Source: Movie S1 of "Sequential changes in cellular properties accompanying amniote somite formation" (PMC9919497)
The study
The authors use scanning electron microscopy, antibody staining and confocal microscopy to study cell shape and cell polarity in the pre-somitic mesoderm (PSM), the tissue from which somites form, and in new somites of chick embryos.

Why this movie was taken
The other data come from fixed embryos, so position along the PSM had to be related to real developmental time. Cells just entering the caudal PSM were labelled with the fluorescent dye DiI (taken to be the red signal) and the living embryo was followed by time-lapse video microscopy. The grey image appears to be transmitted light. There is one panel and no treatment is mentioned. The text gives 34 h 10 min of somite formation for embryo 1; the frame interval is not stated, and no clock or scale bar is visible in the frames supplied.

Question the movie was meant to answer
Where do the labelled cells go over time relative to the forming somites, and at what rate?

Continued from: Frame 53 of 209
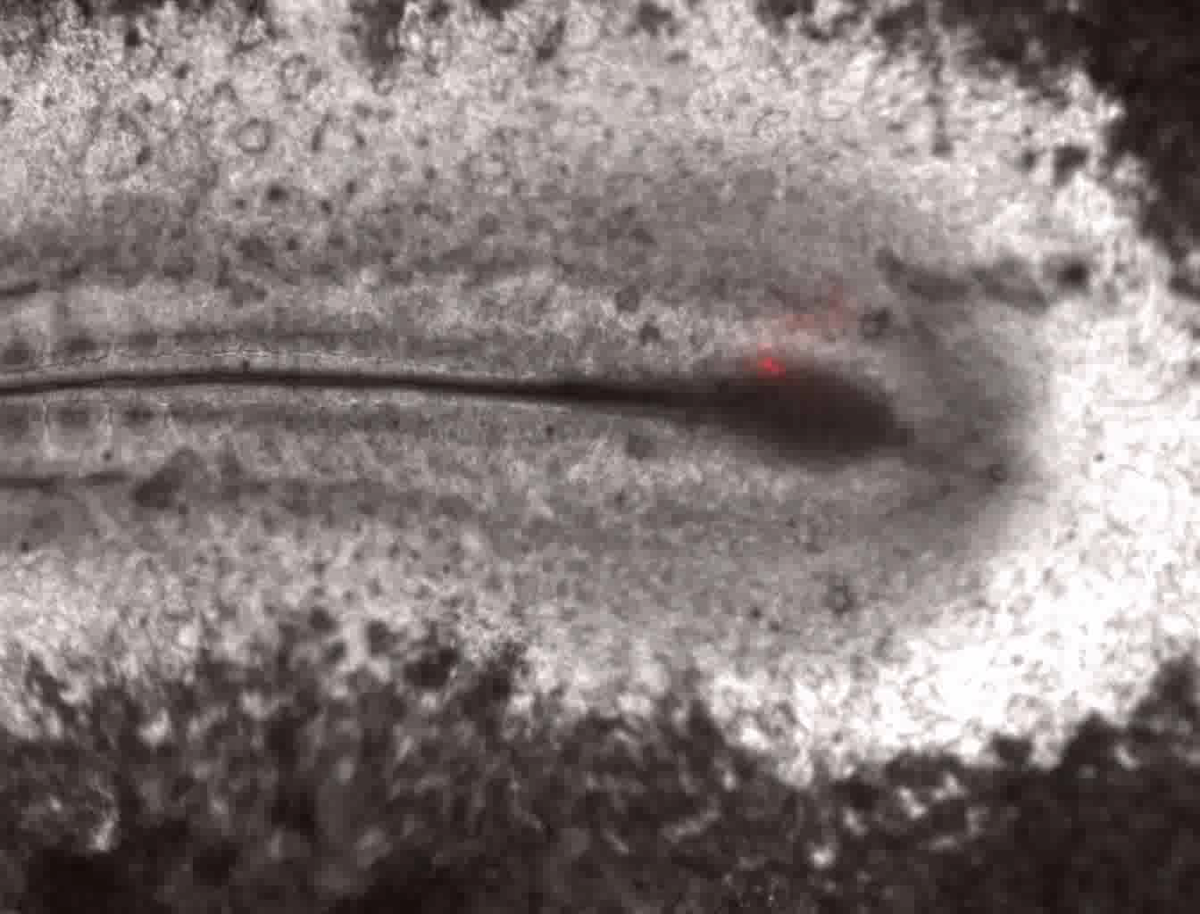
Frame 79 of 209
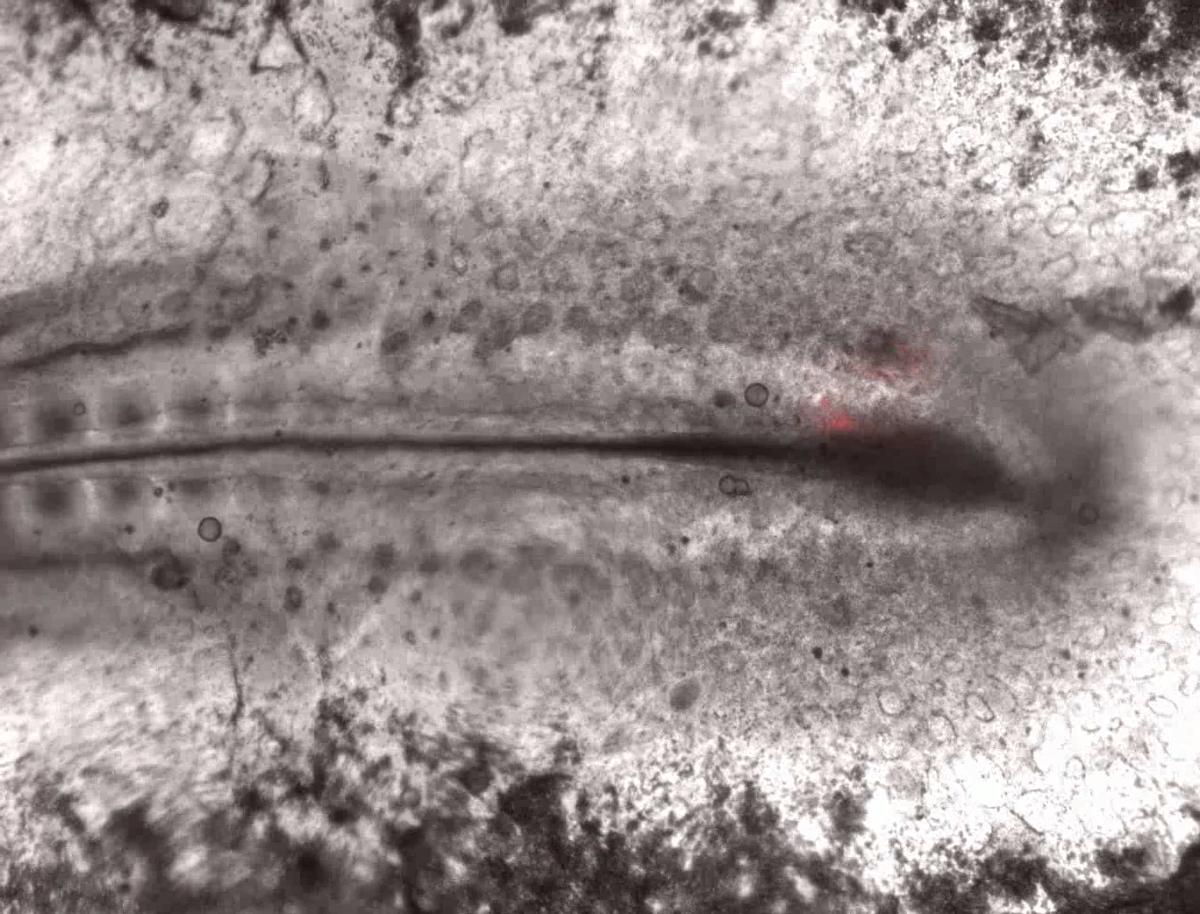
The growing tail end is pulling away from the DiI cohort, leaving the labelled cells relatively more rostral in the caudal PSM. The cluster now lies beside the tapering rostral shoulder of the midline mass. Its gap to the caudal tip has widened gradually by about a third, much more than in the earlier short intervals. The trail stays with the cluster, not the tip, as expected if a patch of mesoderm is left behind together without active migration forward. The mass itself has become longer and narrower, so convergence and extension of midline cells probably contribute to the gap.

Rostrally, the youngest boundary of the previous frame can be followed as it slid about one somite length away from the cohort, so the PSM between stretched. A new cleft sharpened behind it on both sides of the axis, about 9 block lengths from the cohort, and a fainter one is appearing beyond. At the inferred 10 min per frame, one boundary completed and another begun in about 4 h is slower than the 90-minute rhythm, unless blur hides the newest clefts.

The inner area opaca has opened further and rounded outlines are clearer in the pellucida, consistent with spreading or early vascular remodelling, although improved focus there contributes.

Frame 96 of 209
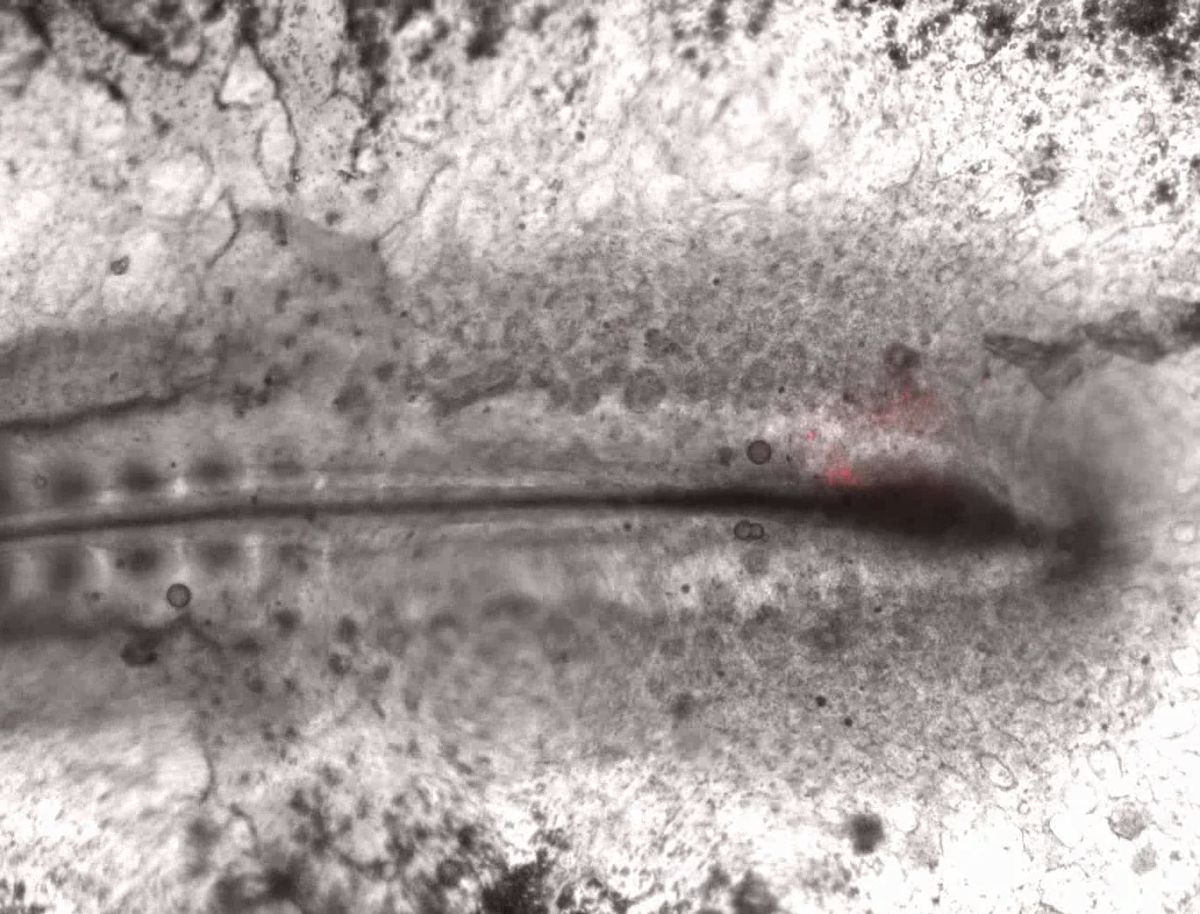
Segmentation is now advancing faster than the tissue ahead of it stretches, so the segmentation front is closing on the DiI cohort. The last clear cleft of the previous frame can be followed throughout. It slid rostrally away from the labelled cells by about four fifths of a somite length, so the intervening paraxial mesoderm lengthened. Even so, the faint cleft caudal to it sharpened and another became visible behind that, on both sides of the axis. The cohort now lies about 7 block lengths from the last boundary, down from about 9, without needing to migrate forward itself. At the inferred 10 min per frame, the interval lasts nearly 3 h, so two boundaries would fit chick's known 90-minute rhythm, although the first had already begun.

The gap to the midline mass's caudal tip widened only slightly. A small labelled group has separated rostrolaterally from the main cluster, perhaps through local mixing of mesenchymal cells. Dense tissue has become more distinct just behind the tip, probably tail bud or remaining streak.

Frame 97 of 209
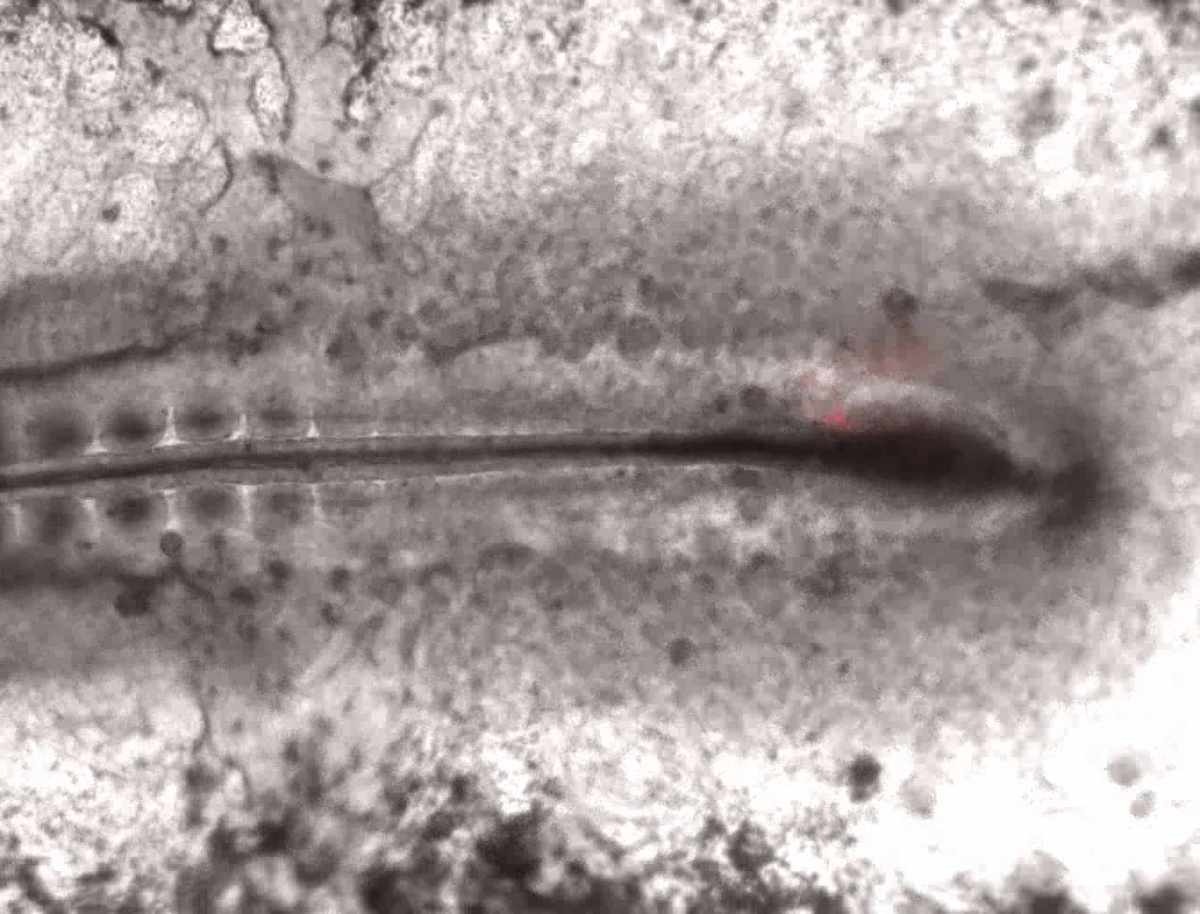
The embryo made no measurable progress over this interval: the somites, the DiI cohort and the midline mass shifted sideways together, and their spacing along the axis held within a few percent.

Refocusing onto the paraxial mesoderm shows how segmentation is graded. The rostral clefts flare where they meet the gap beside the neural axis, as expected of cell-poor, matrix-filled spaces between epithelial blocks. The last sharp pair confirms the 7-block estimate for the cohort. About one block caudal to it, a faint notch sits at the medial edge of the PSM, possibly the next boundary starting, though it may only have been out of focus before. The gap along the neural axis continues caudally beside unsegmented PSM, so the two tissues are already separate there.

The main cluster stayed sharp while the small rostrolateral group and the trail blurred. They may lie at another depth, so my suggestion of mesenchymal mixing is less secure.

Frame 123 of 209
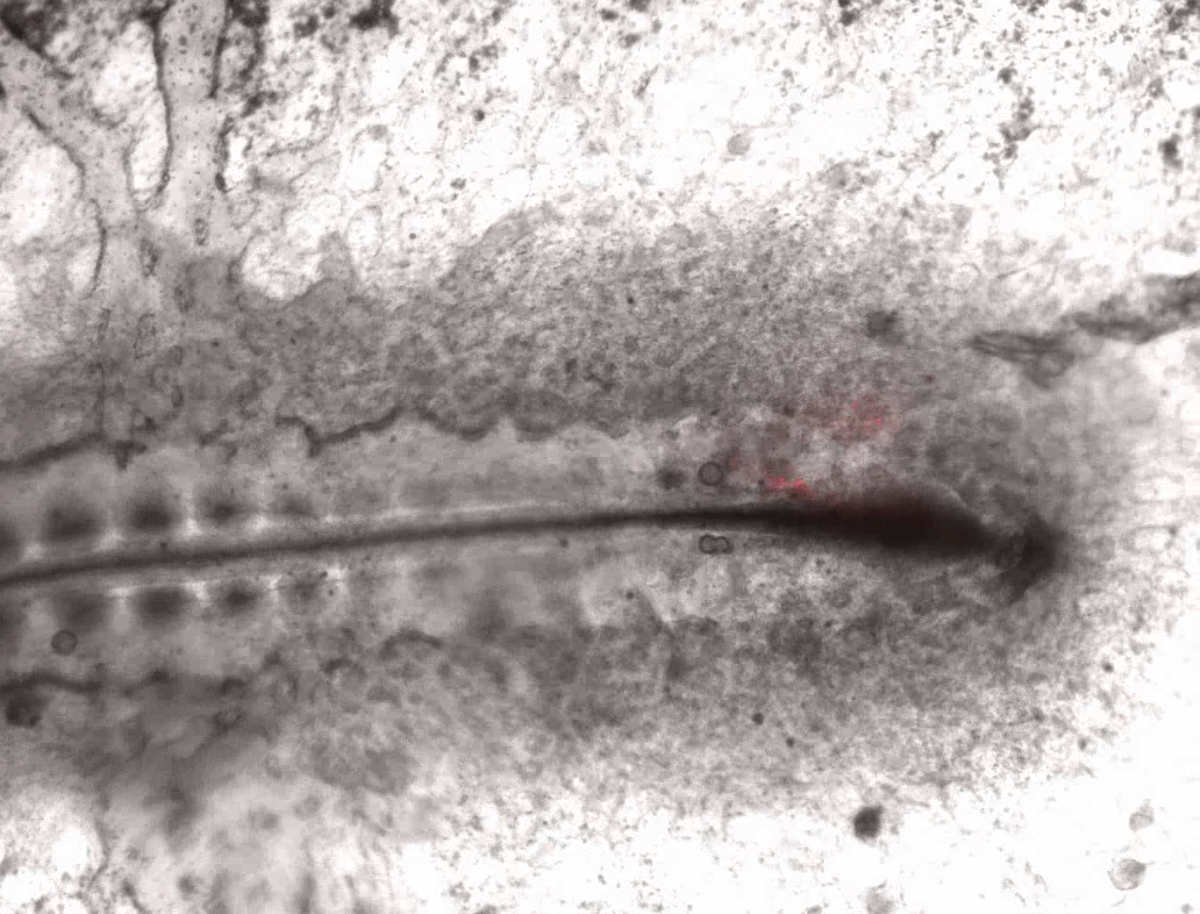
The segmentation front advanced by two clear boundaries and perhaps a third, while the axis continued to stretch. The last sharp cleft of the previous frame can be followed rostrally. The faint notch behind it became a paired boundary, so it was a somite starting to form and not only a focal effect. A further cleft then opened behind that, first clear on one side, and a fainter one now lies beyond it. At the inferred 10 min per frame, this fits a rhythm of 90 minutes to 2 h.

Paraxial mesoderm between the followed cleft and the DiI cluster lengthened by about one somite length, so the cluster is still 6 to 7 blocks from the last clear boundary. The cluster's gap to the tail end barely grew, so the front's gain came mainly from segmentation, not from new recession of the tail. The labelled cells are also separating along the axis: besides the main cluster, a dim streak of label now runs caudally along the midline mass, about two block lengths behind it. Some labelled cells have therefore probably stayed nearer the progenitor region. The lateral label fell slightly caudal to the cluster, probably through medial and lateral tissue elongating differently. Dense tissue behind the midline tip looks smaller and more compact, consistent with tail-bud condensation, though sharper focus contributes.

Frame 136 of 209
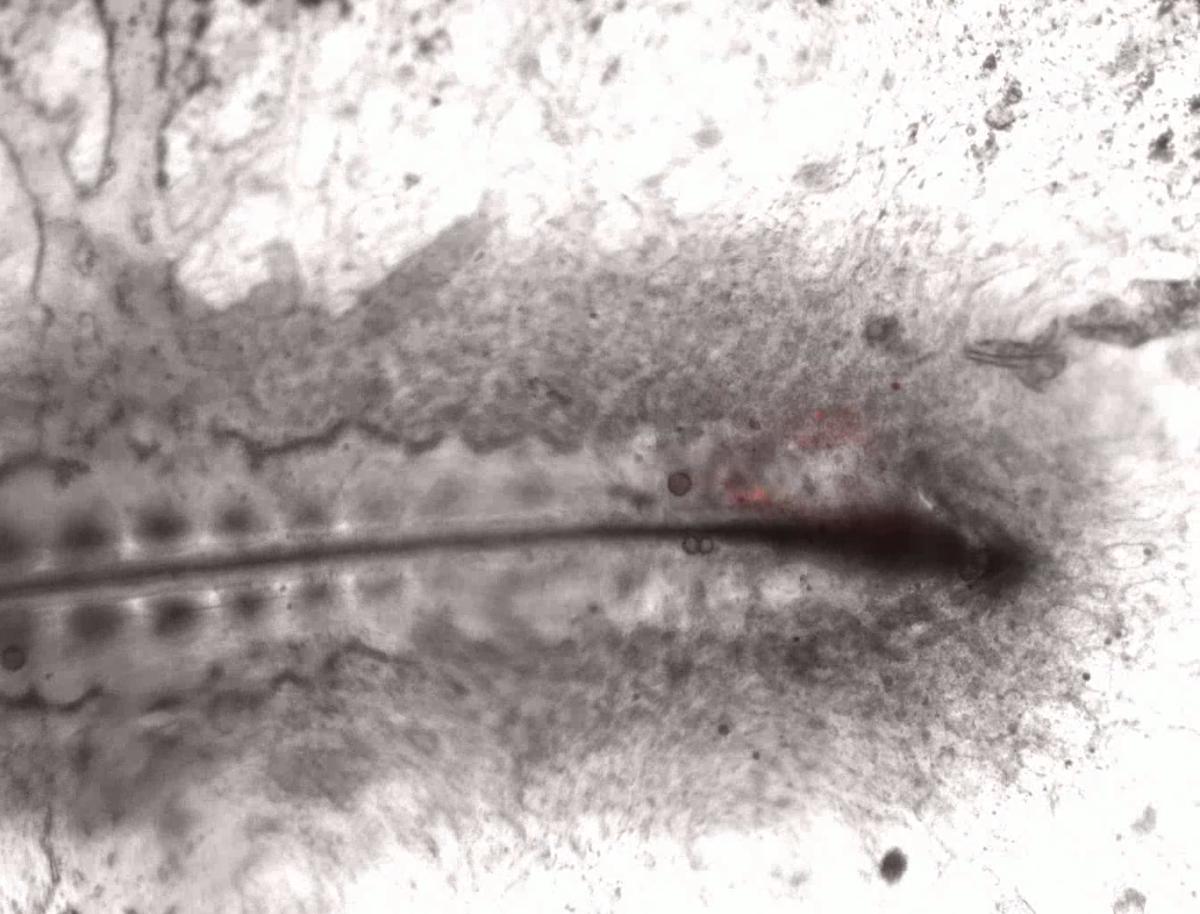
Segmentation added one clear new somite pair and is starting another, bringing the front closer to the DiI cohort. The last well-defined block of the previous frame can be followed rostrally; the paraxial mesoderm behind it has condensed into another block with a cleft on both sides of the axis, and a fainter boundary lies beyond that. At the inferred 10 min per frame, one to two somites fit the 90-minute rhythm. The cohort is now about 6 block lengths from the boundary that is clear on both sides and about 5 from the fainter one, while the intervening mesoderm stretched only slightly, so its relative advance again reflects front movement more than migration.

The gap from the cohort to the tail tip grew by only about 5 percent, so axial growth adds little to this approach. The dim label along the midline mass keeps its place well behind the cluster. The midline mass and the dense tissue behind it now form one pointed end, consistent with tail-bud condensation. Laterally, a straight margin sharpened gradually in the pellucida, possibly a sheet folding under tension.

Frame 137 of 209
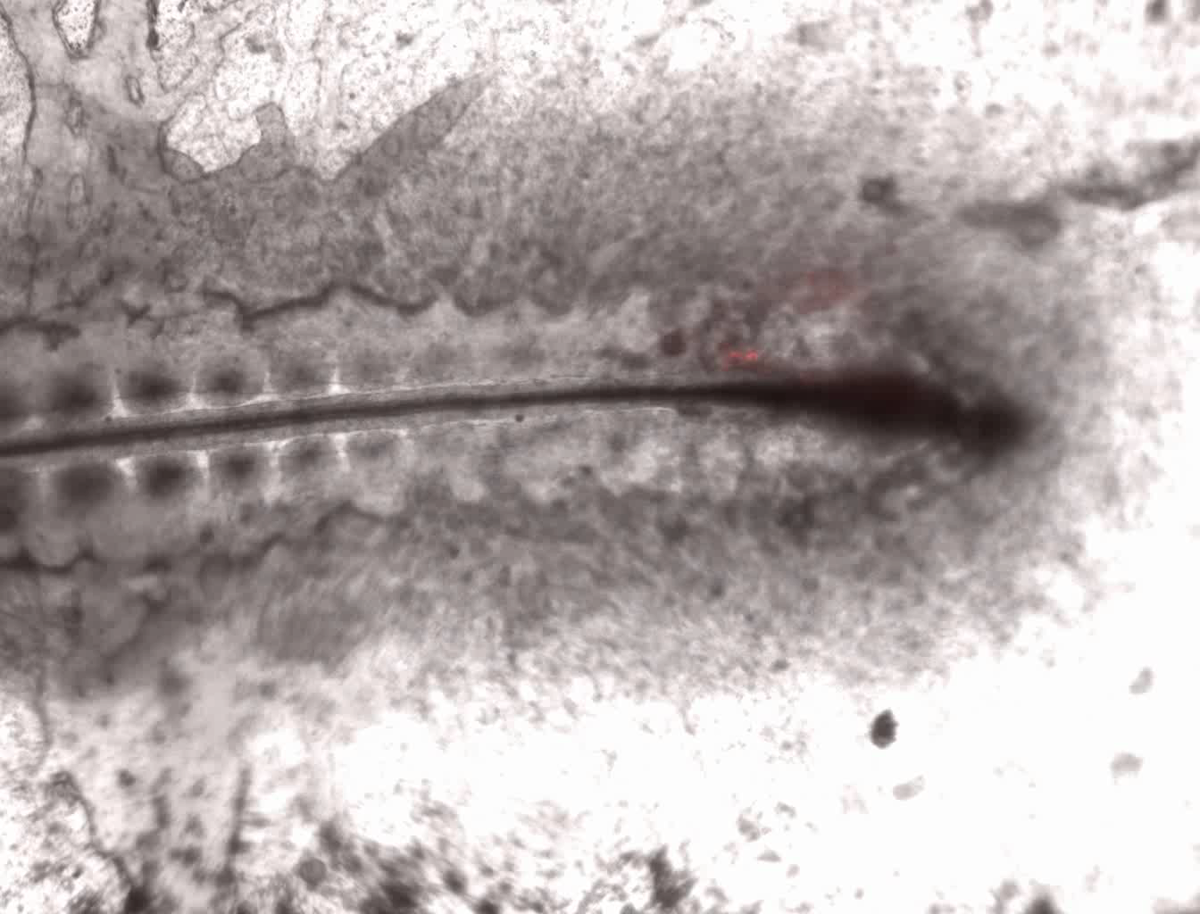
The embryo made no measurable progress over this interval. The somites, the DiI cluster and the tail end all shifted sideways together as the field was moved, and their spacing along the axis held within about 1 to 2 percent.

Refocusing onto the paraxial mesoderm supports the last count. Flared, probably matrix-filled clefts now separate the caudal somites on both sides, and the most caudal one is clearest on the side opposite the label. The cohort lies about 5 block lengths beyond it. On the labelled side, two faint dense centres continue at somite-like spacing. They may be PSM condensing ahead of its boundaries, but both were already there, so they are not new somites.

The main cluster stays crisp while the lateral label blurs, again suggesting different depths. The tail end looks blunter, with a slight waist between the midline mass and the tissue behind it, so the single pointed end I described was partly focal. The straight pellucida margin sharpened with focus too, which weakens my folding idea.

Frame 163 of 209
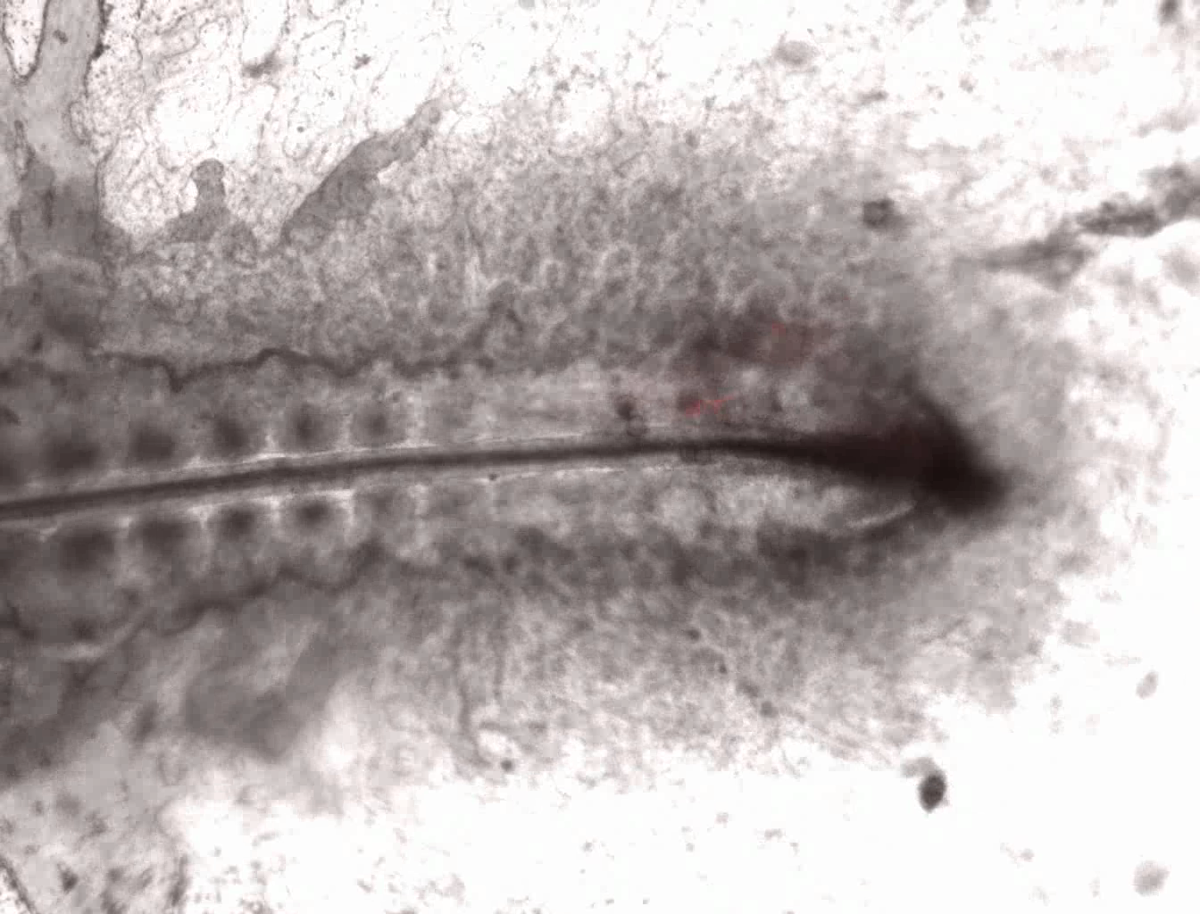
The segmentation front gained another step on the DiI cohort, though slowly. A cleft followed throughout slid away from the labelled cells by about a third of a somite length, so the paraxial mesoderm between kept stretching. Behind it, the cleft that was clearest opposite the label became well defined on both sides, another paired boundary appeared, and a fainter one lies beyond. The cohort is now about 4 block lengths from the last clear boundary, down from 5. At the inferred 10 min per frame, a 90-minute rhythm predicts nearly three somites, so either segmentation slowed or the newest boundaries are still too faint to see.

The dim label along the midline mass has moved farther caudally relative to the cluster and now lies inside the dense tail end. The labelled population has therefore probably split: most cells are left in the PSM while a few stay with the tail-bud region, as known for cells resident in the chick node and tail bud [PMC10497457].

The gap to the tail tip grew only slightly. The narrow waist gradually disappeared as the midline mass became a broad, dense wedge, with a bright curved edge persisting beside it. This supports tail-bud condensation, perhaps with early tail folding. Rounded meshwork in the lateral tissue also became clearer, possibly a forming vascular plexus, though focus contributes.

